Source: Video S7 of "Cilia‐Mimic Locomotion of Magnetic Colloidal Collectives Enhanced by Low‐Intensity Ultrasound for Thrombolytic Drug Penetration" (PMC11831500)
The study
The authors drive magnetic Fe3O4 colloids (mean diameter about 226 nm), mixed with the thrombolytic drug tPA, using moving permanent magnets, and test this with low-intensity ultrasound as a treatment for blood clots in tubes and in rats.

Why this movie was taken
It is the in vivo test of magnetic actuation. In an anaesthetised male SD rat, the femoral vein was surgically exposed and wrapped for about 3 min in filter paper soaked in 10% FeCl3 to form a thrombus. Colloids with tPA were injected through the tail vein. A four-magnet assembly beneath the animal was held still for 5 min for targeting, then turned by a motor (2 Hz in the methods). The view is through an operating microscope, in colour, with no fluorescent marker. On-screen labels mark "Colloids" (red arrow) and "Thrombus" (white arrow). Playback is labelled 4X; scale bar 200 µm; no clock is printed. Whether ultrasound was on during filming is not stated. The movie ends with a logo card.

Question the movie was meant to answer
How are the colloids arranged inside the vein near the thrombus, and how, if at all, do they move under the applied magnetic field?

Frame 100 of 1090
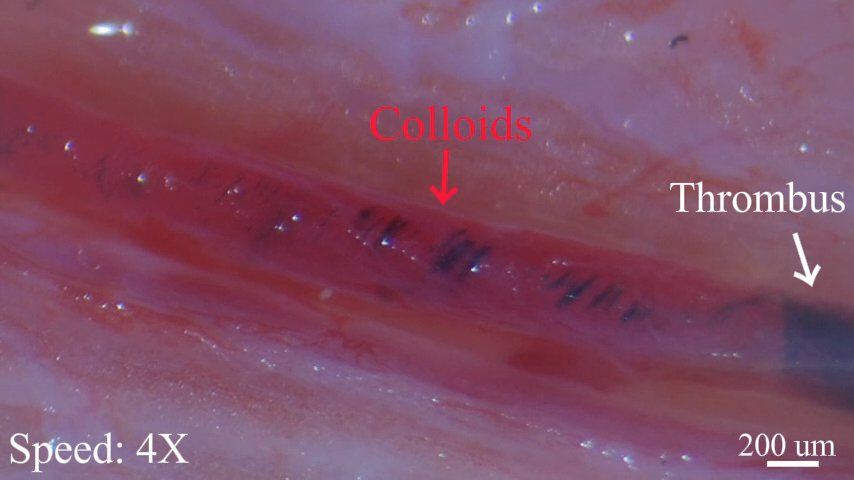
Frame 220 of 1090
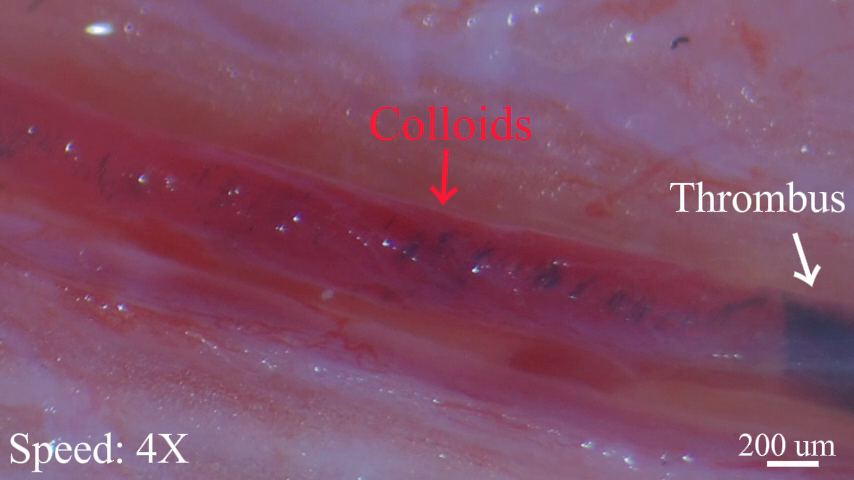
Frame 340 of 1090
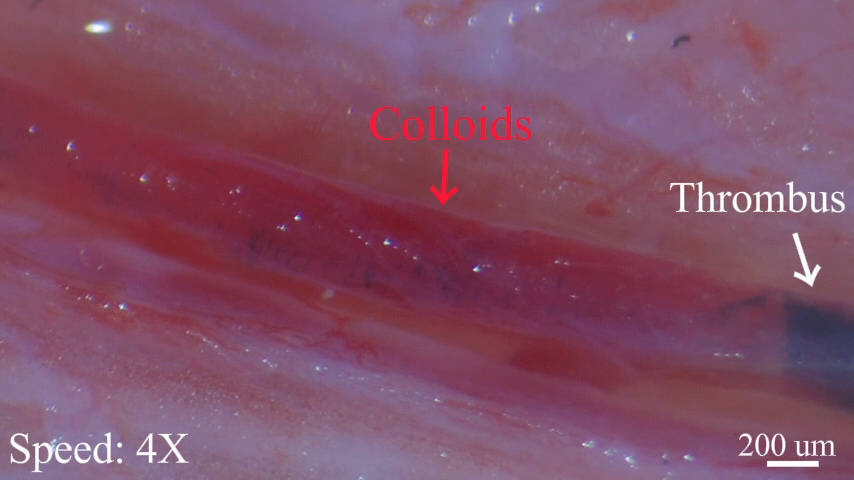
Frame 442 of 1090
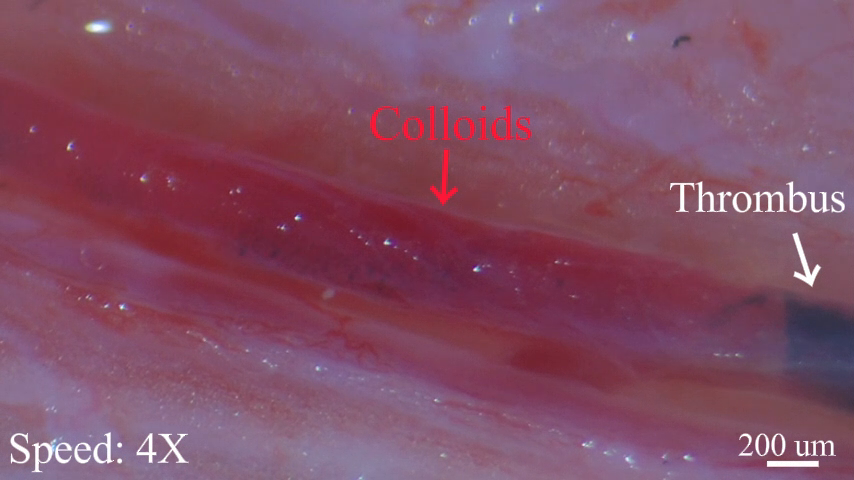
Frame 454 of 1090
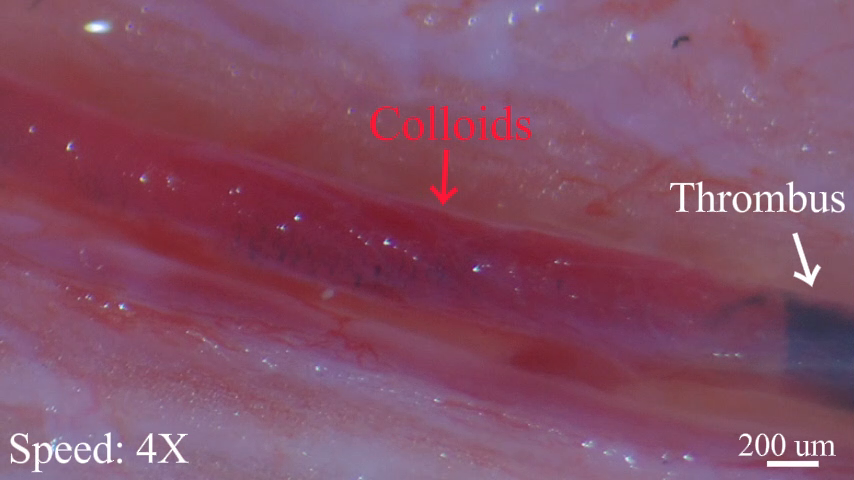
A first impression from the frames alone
Travel reverses direction when tilting begins. Seen: steadily tilted bundles move away from the clot until about 250. Once tilting begins they cross to one wall, close in from both ends and creep toward the clot. Inference: static field gradients and rotating-field motion may drive the particles in opposite directions, so targeting and stirring phases could work against each other. A shift of the magnet centre when the motor starts, or a flow change, could also explain it.

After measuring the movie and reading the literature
Particles keep leaving the clot when stirring starts
In one rat vein, the five magnetic particle bundles that could be followed through the start of tilting all kept moving away from the clot, and the three nearest the clot sped up; the slow return came much later and fits operators steering the magnet, which the film does not show.

What could not be tested comes first. Magnet position, rotation sense and blood flow are not recorded, and no other opened movie shows a switch from still to turning magnet. Everything about cause is therefore inference from one vein.

The claim was that colloids move away from a clot while their bundles hold a steady angle, then reverse toward it when tilting starts. I straightened the vein and made a position-time image. The steady phase is real: until about frame 240 bundles hold 122-130 degrees and slide away from the clot, slower near it. Tilting begins at about 243-257.

The reversal at that moment is not there: 0 of 5 bundles that could be followed through onset turn back. The three nearest the clot speed up away from it, by 2.3 to 4 times. A separate speed measure agrees, and recovers synthetic tracks of the opposite sign. Against this, I picked the five by eye from 11 detected peaks, and one weak peak reads slightly toward the clot. Only the far-end ridge later turns toward the clot, while material crosses to one wall. The pattern is convergence on one zone.

A return toward the clot does happen, but 130-200 frames later, depending on threshold: the band centre moves from 306 at frame 429 to 443 at 677. Some of this lies around grey veils that cross the view, possibly a hand or tool.

The paper offers an ordinary account. In the rat set-up the magnets sit on a robotic arm (Fig S25). Direction is set by changing rotation sense and magnet position. Tube experiments drive colloids upstream and then downstream on purpose. Figure 6c has them near, far, near and far from the clot over three minutes. Video 2 and Fig S11 show gathering into a swarm, and Video 3 and Fig S12 show steering.

So the idea that the static gradient and the rotation oppose each other is not supported: the bundles near the clot are driven the same way, only faster. Gathering at the rotor's field centre followed by steering fits best, but flow or a moving magnet could already act in the steady phase.

The nearest paper is the source itself; two others that I opened combine gradient and rotation, or send swarms to the wall and upstream. What is left is small: clot-side bundles leaving faster when tilting starts, three of three in one vein. Logging magnet position while the motor is started and stopped would settle it.

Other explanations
A. Static gradient and rotation drive in opposite directions generally (first reader). Against: 5/5 bundles keep direction, 3/3 clot-side ones faster. For: only the single far-end ridge turns. 0.07.
B. Magnet centre shifted when the motor started. Not separable from the leading account; 0.4, overlapping it.
C. Flow change. For: unmeasured, and could explain the steady-phase drift. Against as sole cause: the two ends move oppositely at the same time. 0.15.
D. Camera or focus artefact. Shift 3 px or less, fixed highlights stay put. Under 0.03 for tracks; veiled frames unusable.
E. Centroid bias from fading bundles. Real before about 300 (summed darkness 3690 to 1673); tracks used there.
F. Aliased beating. Affects angle and beat frequency, and may add error to 28-frame speeds; long tracks are net transport. 0.05.

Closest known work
PMC11831500 (source, opened): nearest. Same colloids steered both ways by one rotating magnet; Fig 6c to-and-fro. Left as new: speeds of 5 bundles through motor start in one vein. PMC10042322 (passages opened): Fe3O4 swarm under tilted rotating field goes to the wall and upstream; no static-to-rotating switch in the passages read. PMC8302636 (passages opened): gradient plus rotating field combined, set by coils along one desired direction. PMC10593945: search listing only. Five searches, not exhaustive.

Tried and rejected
Whole-lumen centroid before 300: biased by fading. Greedy ridge tracks: some jumped onto fixed highlights. Path tracking: 4 of 11 peaks hopped or were weak, set aside by eye; in its later window (301-331) ridges at s 384, 431, 492, 514 still move away (-0.7 to -1.9), with s 359 at +0.1 and s 317 at +1.5 (weak), and fixed ridges at zero. Beat frequency: aliased. Fig 6c minutes not matched numerically to frames. Micrometre speeds not quoted: frame rate not given, scale bars of Fig 6c and movie appear to differ by eye.

